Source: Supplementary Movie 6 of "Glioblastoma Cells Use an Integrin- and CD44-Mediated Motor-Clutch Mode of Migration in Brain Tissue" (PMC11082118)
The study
The authors place human glioblastoma cells on 300 µm living slices of normal adult mouse brain, leave them overnight to enter the tissue, and film them by confocal microscopy to test competing models of how they move.

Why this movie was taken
It is an example field of GBM80, a low-passage patient-derived xenograft line, used for tracking single cells; no drug is mentioned. Green: tumour cells (GFP-actin or a green membrane dye; which one is not stated for this movie). Magenta: fluorescent isolectin B4, labelling mouse blood vessels and microglia. Single panel. Frames are probably maximum projections of several planes about 10 µm apart, from a tiled scan; the vertical line near the middle may be a tile seam. One frame every 10 min, printed clock 0 to 590 min. Scale bar 100 µm.

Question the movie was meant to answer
How, if at all, do individual GBM80 cells change position and shape in brain tissue over about 10 h?

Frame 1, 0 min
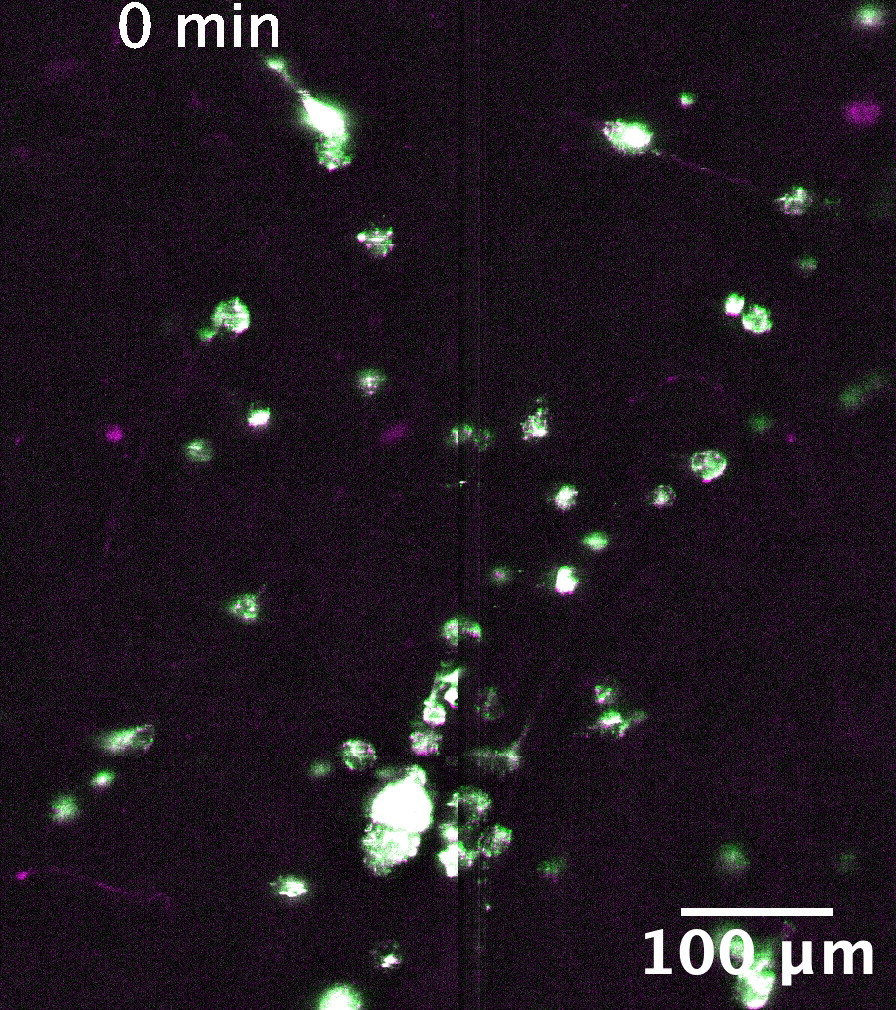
Human glioblastoma cells are sitting in or on living adult mouse brain, where an invading cell must squeeze through narrow spaces between neurites, glia and vessels. In other studies, glioma cells often do this by extending a thin leading process, gripping their surroundings through adhesions such as integrins or CD44, and pulling the cell body and stiff nucleus forward with actomyosin. Bleb-driven pushing from a contractile rear, or water flux through the cell, are alternatives. Each should move and deform the cell differently, which is what tracking these cells can test.

After the overnight period, the GBM80 population is mixed. Most cells are compact and roughly 10 to 25 µm across, with no clear front, and several crowd into a clump low in the field. A minority are polarised: one near the top sends a tapered process some 35 µm from its body, and a few others carry finer extensions. The round cells could be resting, poorly embedded, dividing or dying; one frame cannot say, nor can it show that the polarised cells are moving.

Isolectin marks only a few faint, thin vessel-like segments and small bodies, perhaps microglia, so vessel guidance will be hard to judge. Its overlap with tumour cells is probably bleed-through.

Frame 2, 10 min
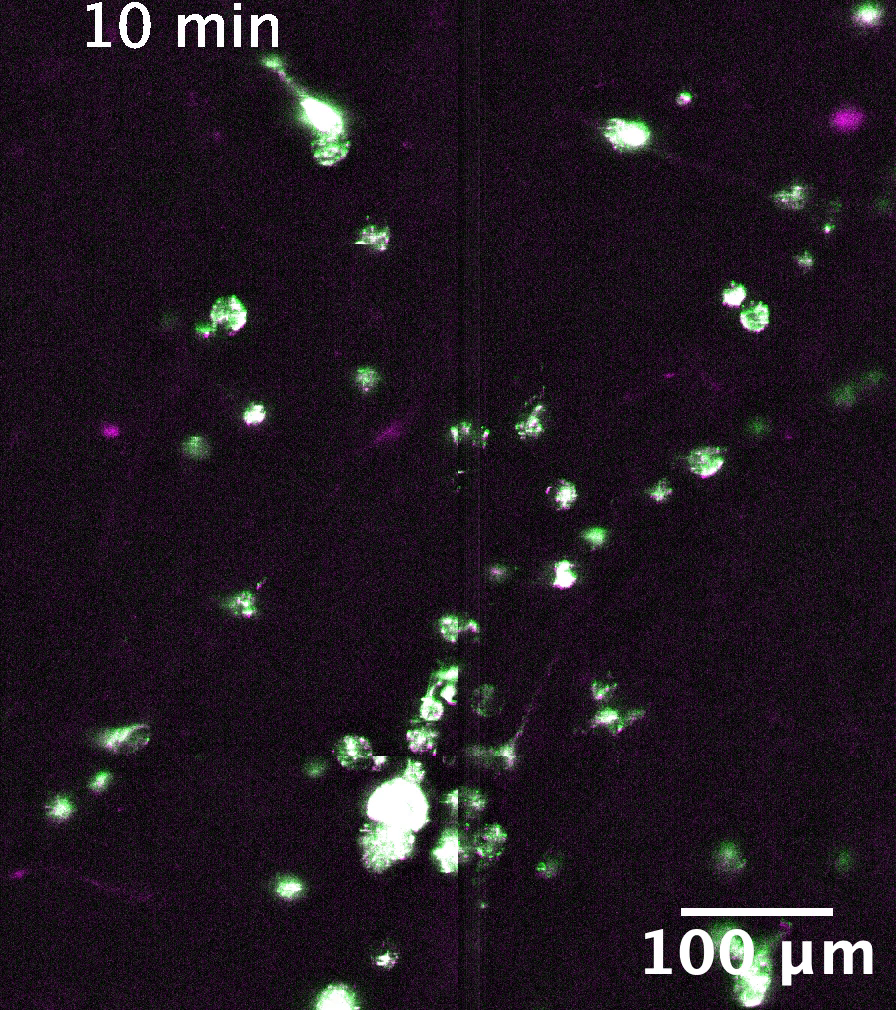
Over these 10 minutes the tumour cells hold their ground. Nearly all of them shift together by about 2 µm in the same direction, which is slice or stage drift. The polarised cell near the top keeps its process length, and both tip and body move only with that drift. This fits slow migration: glioma cells in other slice studies often cover only a few micrometres to tens of micrometres per hour, so one interval cannot separate resting cells from advancing ones.

Cell edges look livelier than cell positions. Several rounded cells change their surface texture, perhaps from actin or membrane remodelling. The forked cell beside the clump shows its thin process farther out, possibly by protrusion, but a small focus change could do the same, since isolectin-marked segments also fade.

One isolectin-positive body at the upper right moves about 10 µm relative to its neighbours and keeps a smooth oval outline without visible processes. It is probably a rounded microglial cell or macrophage, though a loose fragment is possible.

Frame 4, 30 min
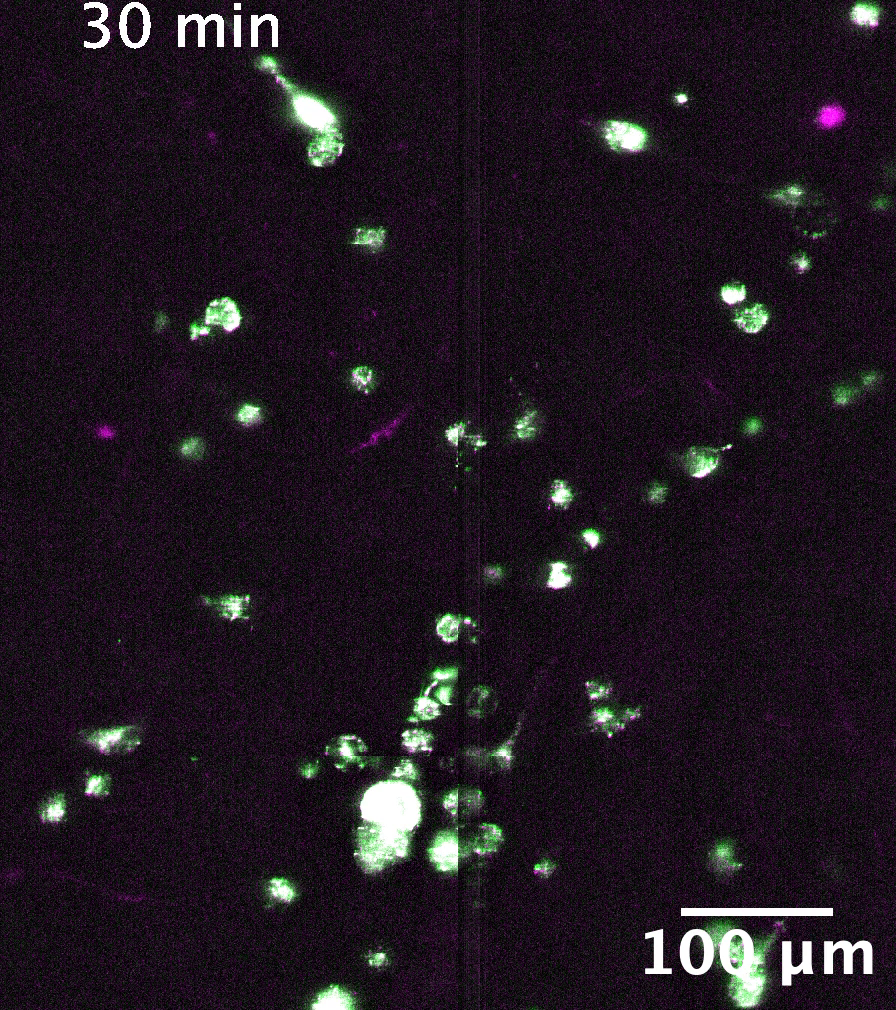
Tumour cells are remodelling their protrusions while their bodies stay nearly in place; most displacement is again a shared drift of about 3 µm. Left of the clump, one cell loses a short spike on one side while a process lengthens on another, reaching roughly 15 µm by 30 min. Right of centre, another cell sends out a thin process with a bright tip, about 12 µm long and mostly new since 20 min. Such quick turnover suggests actin-driven probing for a path or grip; neither body clearly follows yet.

The polarised cell near the top may have closed 2–3 µm on its process tip, too little to call a step. Near the upper edge, a long, thin strand next to another tumour cell fades. It shows mainly in the isolectin signal, so it may be a vessel or a microglial process rather than a tumour protrusion, and focus could explain the loss. The forked cell's process also dims, so its earlier apparent extension may have been focus.

The isolectin-positive body travels another 8 µm or so beyond drift and rounds up, favouring a motile microglial cell or macrophage. An isolectin-marked structure left of centre sharpens into a thin, branched form, possibly a ramified microglial cell.

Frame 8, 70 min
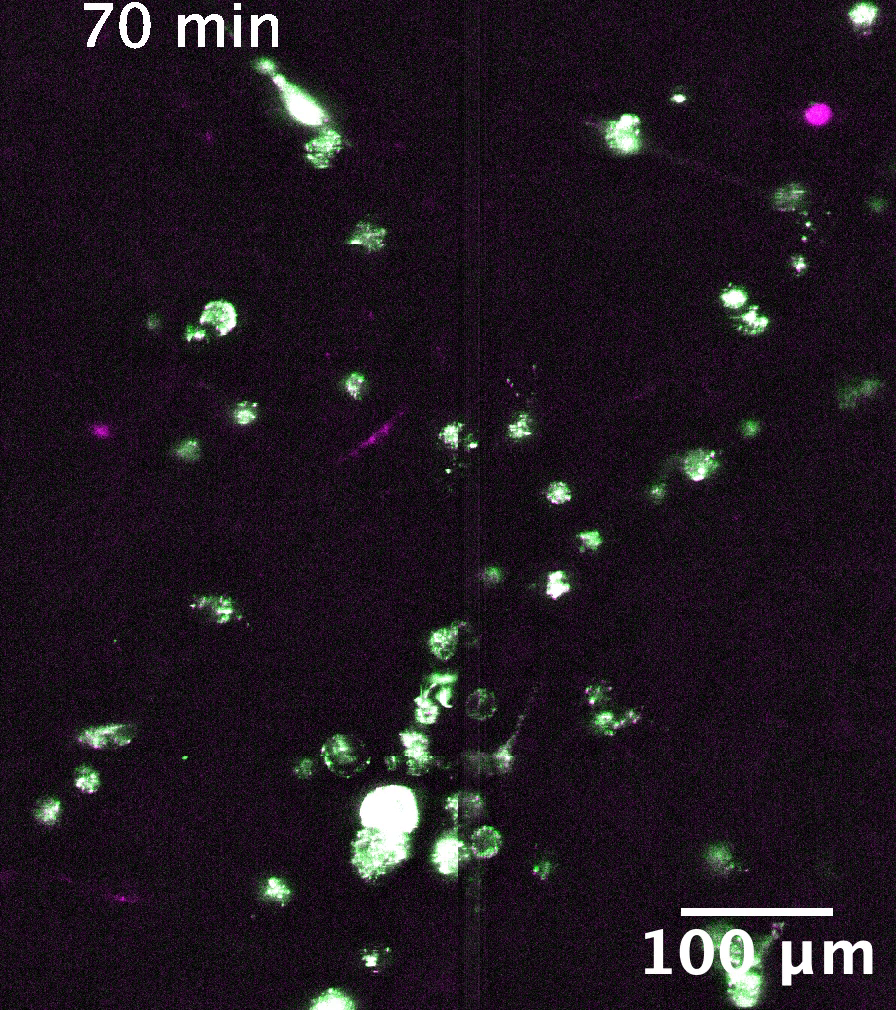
The clearest polarised tumour cell now moves in the direction of its leading process, as expected if a process grips the tissue and contraction brings the body up behind it. Near the top, the process tip stays almost fixed while the body advances about 8 µm beyond drift in 40 min, shortening the gap from roughly 43 to 34 µm; this supports the slight closing suspected at 30 min. Left of the clump, the cell that had lengthened a process shifts only about 3–4 µm the same way beyond drift, a weak second case. Traction through actomyosin and adhesions is probable, but force is not measured, and pushing from the rear is not excluded.

Not every probe leads to a step: right of centre, the bright-tipped process is gone by 50 min and its body rounds up in place. The upper-right cell bulges out a rounded lobe roughly 12–15 µm across by 70 min, perhaps a large bleb or an overlapping neighbour, with no body travel so far. The faint strand beside it, about 80 µm long, shows again after fading, more likely through focus than growth.

Most compact cells only drift, and the isolectin-positive body slows.

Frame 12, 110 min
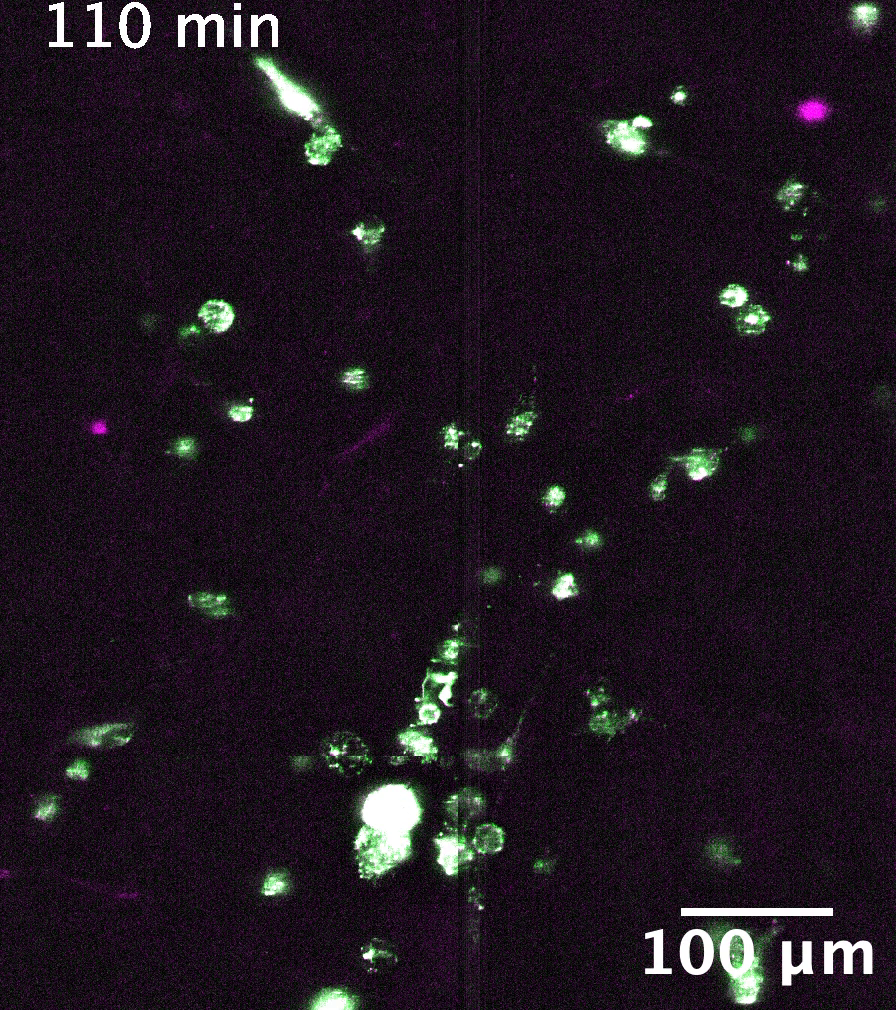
The tumour cells' movement now looks saltatory and cell by cell rather than a shared flow. The polarised cell near the top continues its earlier step: its tip holds while the body advances another 6–7 µm beyond drift, and the beaded, narrow process thickens into a broad wedge as cell contents move into it. The rounded cell behind it stays put. An anchored front with the body drawn forward fits best, though rear squeezing could also fill the process.

Left of the clump, a compact cell moves about 7 µm by 90 min, then pauses, so a leading process visible at this resolution is not required. Its elongated neighbour stretches its front by a similar amount without moving its rear, while another elongated cell farther up shortens mainly from behind.

Right of centre, a larger cell shows short processes on both sides, probably renewed probing without net travel. Many round cells reorganise their surface signal but stay in place. The isolectin-positive body upper right becomes oval and shifts only a few micrometres.

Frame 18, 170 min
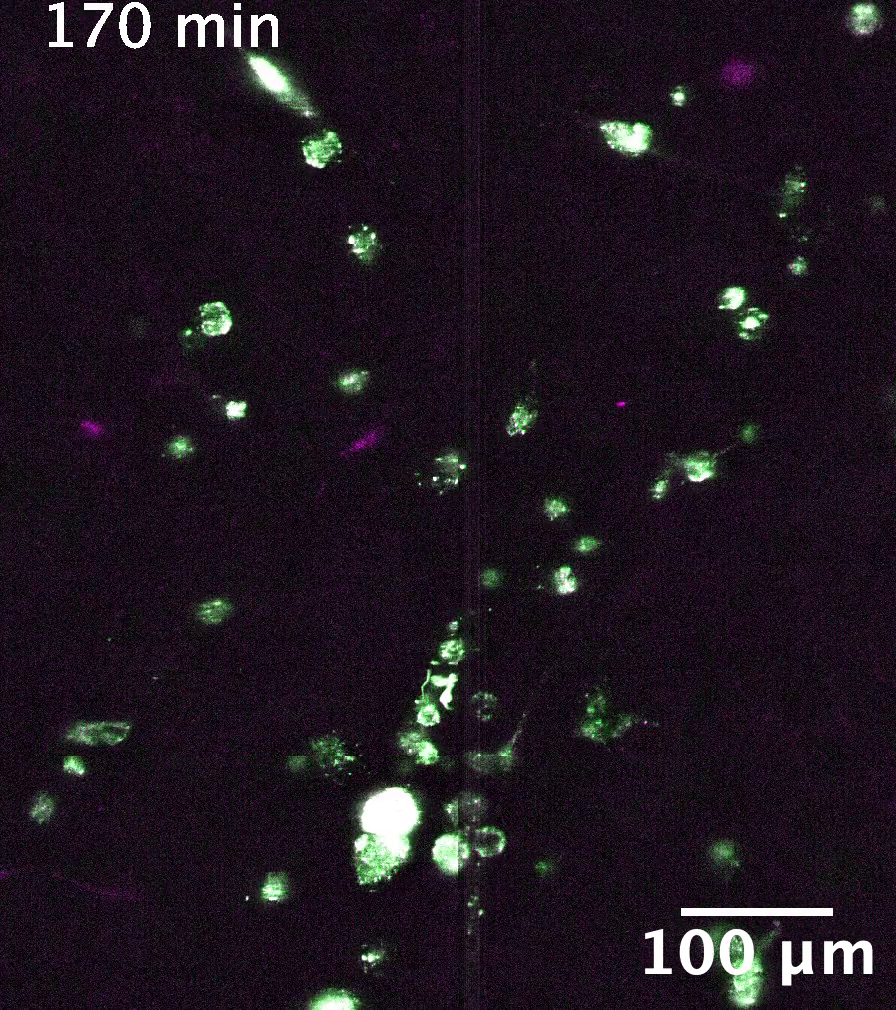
The polarised cell near the top brings its body up to its front. Its contents shift nearly 20 µm forward beyond drift while the tip gains only 5–6 µm, so the former narrow front is now the thick body and a thin, dim tail trails behind. A gap opens from the rounded neighbour, which stays put. Front-first, body-next, rear-last fits pulling from an anchored front; the late, tapering rear may also need actomyosin contraction and adhesion release, and rear squeezing remains possible.

Near the centre, two adjoining bodies merge into one outline, perhaps lobes of a single cell, whose centre shifts roughly 15–18 µm as the upper lobe dims. Fine bright spots lie ahead by 120 min, before the main shift around 140–150 min, suggesting protrusion precedes redistribution of the cell, though the tile seam crosses it. Right of centre, one compact cell starts off alone, about 7 µm beyond drift, without a resolved process. Most others still only drift or remodel their surfaces.

The isolectin-positive body covers about 55 µm, fastest between 130 and 150 min, then dims. This burst again favours a motile microglial cell or macrophage, although a loose fragment is not excluded.

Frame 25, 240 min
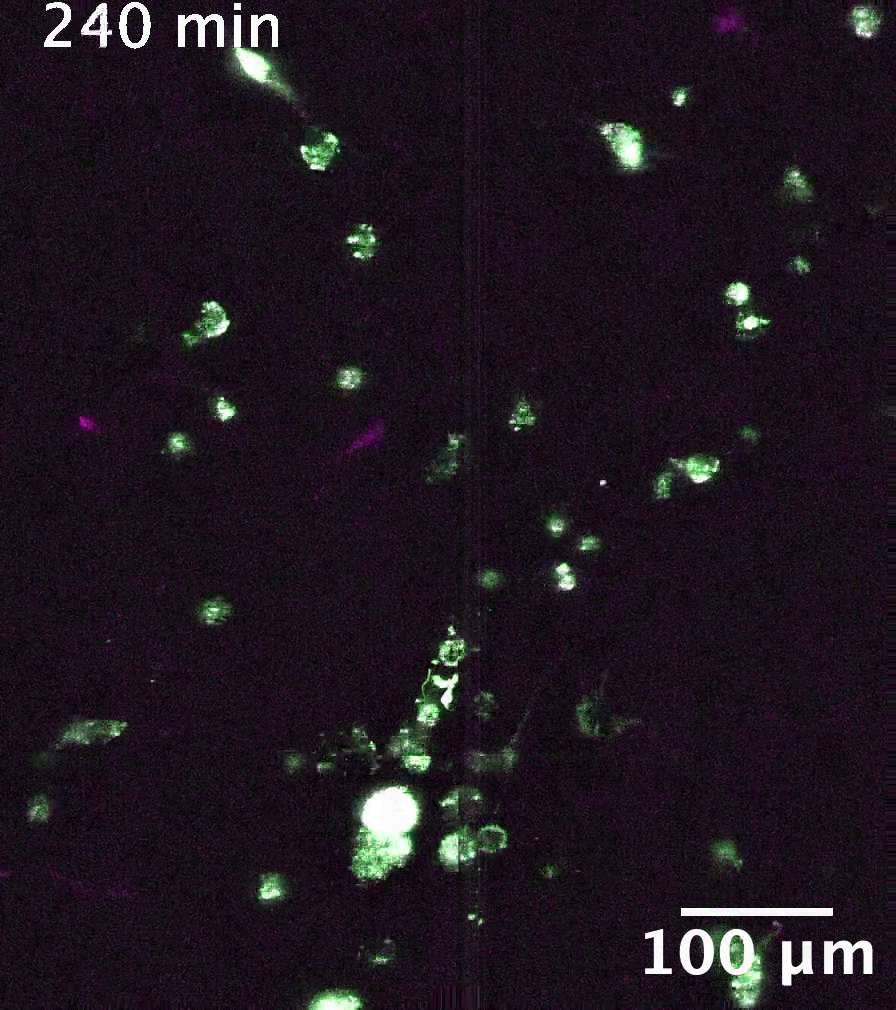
The polarised tumour cell near the top is still advancing. Its body moves another 12 µm or so and its front about 9 µm, with little shared drift, while the rear stays drawn out as a dim strand toward the stationary neighbour. The strand suggests slow release of rear adhesions as front traction pulls the cell on, though contraction at the rear could also contribute.

Compact cells also move intermittently. Right of centre, one travels about 12 µm, mostly by 220 min, then pauses, again without a resolvable leading process. Left of centre, another closes about 7 µm on a fine spot ahead of it. The merged cell near the centre spreads back roughly 10 µm toward its starting place, so its earlier shift was partly reversible stretching. Below the elongated cell at far left, a small body stretches by 180 min and then, at 220 min, is a faint, blurred spot about 10 µm away; leaving the focal range explains this better than merging.

The speckled cell beside the clump rearranges every frame, perhaps through membrane remodelling or fragmentation. The isolectin-positive body moves about 35 µm, fastest between 180 and 200 min, still fitting a motile microglial cell or macrophage.

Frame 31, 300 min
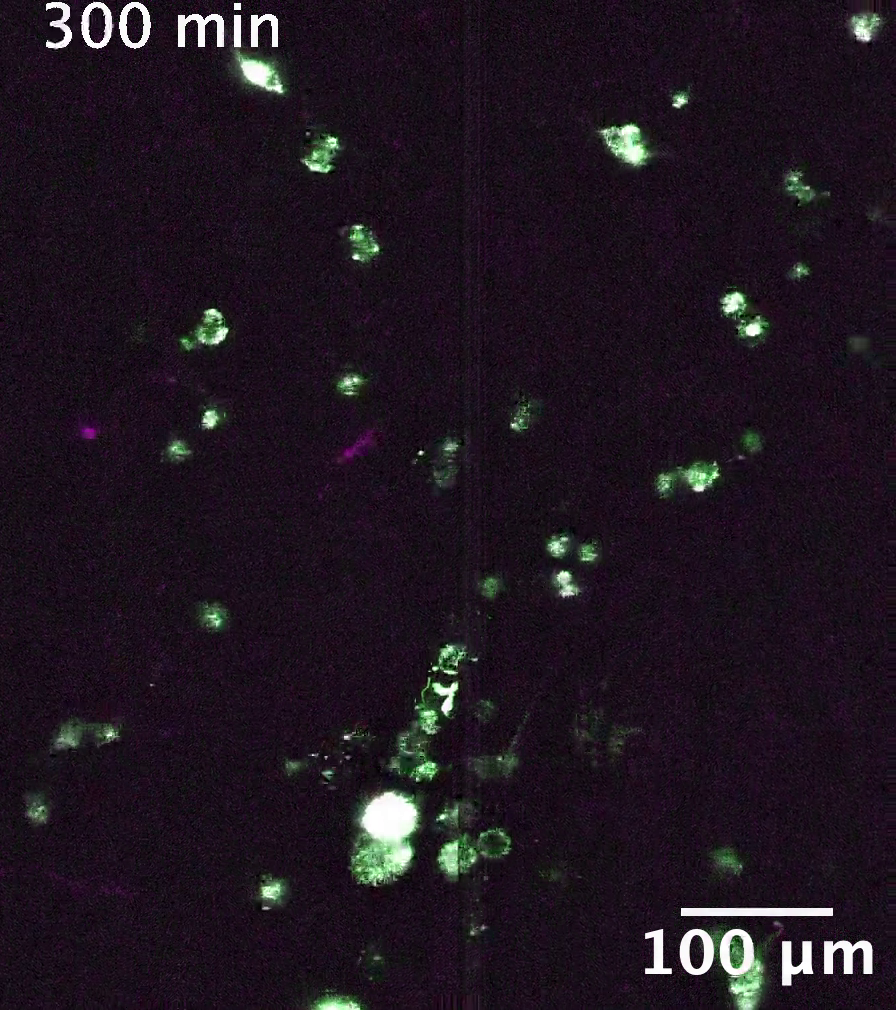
The polarised tumour cell near the top now frees its rear and slips back. The strand behind it shortens by roughly 15 µm, mainly later in the hour, and at 290–300 min the compact spindle itself sits about 5 µm farther back relative to its stationary neighbour. Late adhesion release and actomyosin contraction fit the loss of the strand; the backward slip suggests the front's grip also weakened, although strand thinning below detection is possible.

Other tumour cells move while staying compact. In the trio right of centre, one travels about 9 µm, fastest around 260–280 min, while its two neighbours only drift; left of centre, another covers a similar distance, mostly later. Neither resolves a long leading process, so short or out-of-plane protrusions, or rear squeezing, could drive them.

The larger cell right of centre keeps a thin strand toward a neighbour, with a bright bead near its far end from about 270 min, so this protrusion lasts while the body stays. Right of the clump, a spread cell keeps dimming and loses its outline while nearby cells persist, perhaps through depth change or degeneration.

The isolectin-positive body at the top disappears near the field edge, probably by moving out.

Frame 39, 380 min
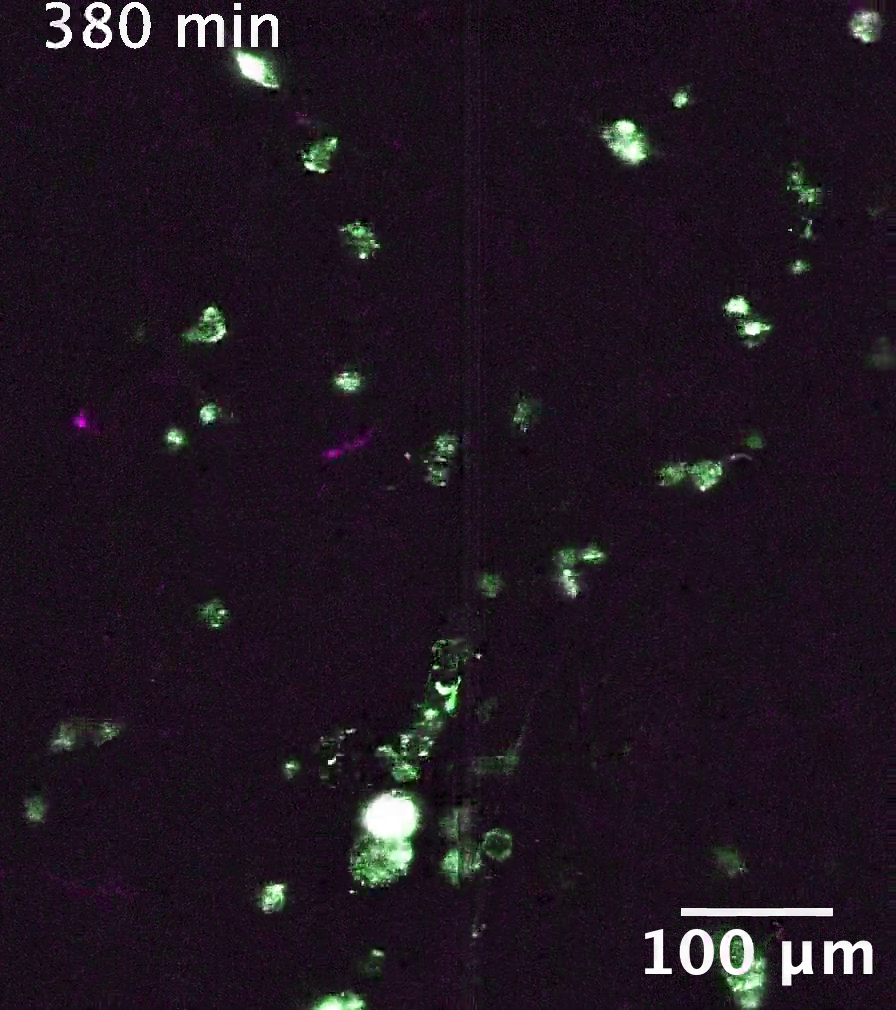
The most travelled tumour cell, near the top, regains the roughly 5 µm it had slipped, so it ends this interval about where it stood at 240 min: it keeps its compact spindle, and the rear strand does not return. A slip and recovery without net gain fits a cell held between steps, although why traction stalls is not visible.

Elsewhere, activity is mostly probing. The cell at the upper right draws out, and from about 340 min bright spots lie ahead of it, some 25 µm toward a small neighbour. This could be a beaded protrusion or shed material, and the body has not followed. On the larger cell right of centre, the lasting thin strand thickens into a curved segment about 15 µm long, by extension or better focus.

Left of centre, a compact cell creeps about 7 µm without a resolved process. In the trio, one cell shifts 8–10 µm against its neighbour while another elongates late. The dimming cell right of the clump is no longer visible by about 380 min, so it has either left the focal range or degenerated.

The isolectin-positive body at far left moves about 8 µm, mainly around 350 min, again consistent with microglia.

